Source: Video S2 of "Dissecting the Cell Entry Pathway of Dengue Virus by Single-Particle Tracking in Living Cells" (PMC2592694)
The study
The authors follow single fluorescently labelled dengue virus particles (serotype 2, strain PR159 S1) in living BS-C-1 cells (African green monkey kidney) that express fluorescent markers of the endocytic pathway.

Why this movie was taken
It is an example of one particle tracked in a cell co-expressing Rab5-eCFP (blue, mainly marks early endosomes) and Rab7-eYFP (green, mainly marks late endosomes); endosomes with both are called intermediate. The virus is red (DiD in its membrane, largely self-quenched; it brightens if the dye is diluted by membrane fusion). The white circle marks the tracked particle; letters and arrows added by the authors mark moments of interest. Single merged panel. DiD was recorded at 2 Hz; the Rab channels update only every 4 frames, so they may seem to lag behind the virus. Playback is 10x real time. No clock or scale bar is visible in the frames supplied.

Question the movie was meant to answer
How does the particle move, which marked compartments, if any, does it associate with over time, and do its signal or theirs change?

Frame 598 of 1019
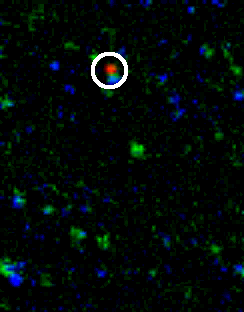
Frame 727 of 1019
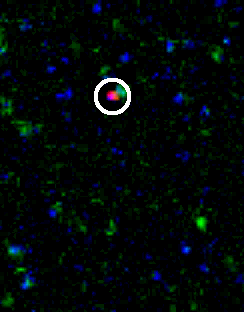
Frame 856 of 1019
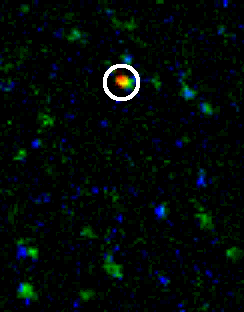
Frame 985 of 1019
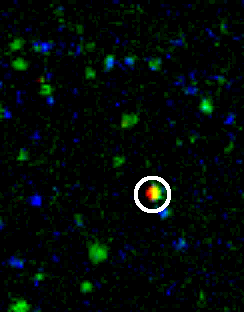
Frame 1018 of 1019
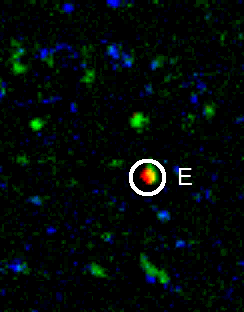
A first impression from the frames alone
A faint DiD-bearing Rab7 body first appears at the edge of the virus's carrier, before E: possible early dye transfer and fission. Seen: at frame 872 a faint DiD spot with Rab7 lies against the carrier's edge. At 901 and 930 it stays behind with a Rab7 body beside a Rab5 body while the carrier leaves. DiD on a Rab7 body is seen again at 988 and 1018, though continuity across these gaps is not certain. Known: after hemifusion or fusion DiD can spread into the endosomal membrane, and endosomes bud and divide. Inference: some dye may have left the viral envelope before the marked brightening at E, and been carried off by fission of the carrier. A second, dimmer virus is the simpler alternative.

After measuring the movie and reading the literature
Faint dye spot is a second, earlier particle
In this one movie, a faint red spot that seems to bud from the virus-carrying endosome just before fusion is very probably a separate dye-labelled particle that moved in from elsewhere about three minutes earlier and was hidden while the picture dimmed.

What cannot be tested comes first: there is no capsid label, no raw DiD data and no acidification block, and the carrier's red is clipped, so dye loss from it cannot be measured. Everything below concerns one spot in one movie.

The first reader saw a faint DiD spot on a Rab7 body appear beside the dengue-carrying endosome near frame 872, stay behind when the endosome ran, and proposed that viral dye had leaked early and been carried off by fission.

The spot is real. It is present in every sampled frame of 881-920, never in background boxes, and stays behind with a Rab7 body while the carrier moves more than 100 px away.

It is not new at 872. About 350 frames (170 s) earlier a spot runs in from the left at 525, 527 and 529, still 45 to 37 px from the carrier, and settles at the carrier's upper left beside a Rab7 body. Between 573 and 868 all red detections near the carrier, 22 of 22 at the stricter threshold, lie in that one quadrant, though neighbouring frames are not independent. Along the interpolated path red is about 100 times that at random offsets, and Rab7 is present in 62% of frames against 13%. When the spot is seen again, there is only ever one (23 of 23 frames).

It seemed to appear because the field dimmed. The brightest green fell by about 40% from about 570 to 860, and two of two unrelated faint red particles almost vanished, then partly returned. Focus drift is likely; rescaling is not excluded.

This meets the first reader's own refutation criterion. The best reading, at about 92%, is a second dim dye-bearing object by its own late endosome. Untracked DiD particles are clear in four of five other movies viewed and absent from one, and many appear in Figure 3A.

Three results go against a complete dismissal. The body came within about 11 px of the carrier centre near 857. Its absolute brightness just after contact equals that before (47.8 and 47.5), but the two control particles recovered only in part, so relative to them it brightened, and it rose to 62.6 while apart. Carrier red dipped by about 10% near 861, although larger dips occur elsewhere. A small exchange of dye therefore stays possible, at about 4%.

The paper mentions neither the spot nor early dye loss. The nearest published idea, flavivirus dye held in small compartments for minutes (PMC3764215), concerns the time after dequenching. Nothing is left as new.

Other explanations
(1) Early dye transfer (hemifusion) then fission of the carrier, as first inferred: about 3%. Against: the object arrives about 170 s earlier, and never are two spots seen beside the carrier. For: carrier red falls from 29,338 to 26,462 between the 841 and 861 bins, a size comparable to the spot; but a larger fall occurs elsewhere (24,333 to 17,035, bins 521 to 601) and pixels are clipped.
(2) A pre-existing dye-bearing Rab7 body gained some carrier dye by contact at about 797-870: about 4%. For: a faint red patch 11 px from the carrier centre at 857, and the spot's brightness relative to the controls rises. Against: its absolute brightness just after (47.8) equals that before (47.5), and its later rise comes while apart.
(3) Two different faint particles, at 525-570 and from 869: under 1%. Still ordinary; the gap tests argue against it.
(4) Compression, crosstalk or spill-over from the carrier: under 1%. The spot is compact, moves, and persists >100 px away.

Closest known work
PMC2592694 (opened): the source. Same: many DiD particles per cell, endosomes merge and split; differs: no second particle or early transfer discussed.
PMC3764215 (opened, passages; nearest to the proposed idea): lipid dye from flavivirus-like particles and yellow fever virus stays in a small endosomal compartment for minutes after fusion. Differs: after dequenching, no shed body before it.
PMC4065388 (opened, passages): retroviruses in Rab5/Rab7 endosomes; states that lipid mixing only shows hemifusion. Differs: content-release assay.
PMC8041880 (not opened, abstract only): endosome fusion and fission in viral escape; topic only.
Nothing is left as new: a second dye-bearing particle next to a tracked one is ordinary. Searches in checks returned nothing on DiD shed by fission before fusion.

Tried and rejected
Carrier DiD before and after 872 as a dye-loss test: clipped and as variable elsewhere. Automatic counts of untracked spots in other movies: failed on their background (430 'spots' per frame in S3), replaced by viewing. Brightness against control particles as a transfer test: slightly favours a gain, but only 4-10 frames per window, two controls that disagree, and unknown depth. Tracing the spot before 513 to the particle near (40,65) at 429-465: suggestive only. Literature searches for early dye shedding: nothing matching.

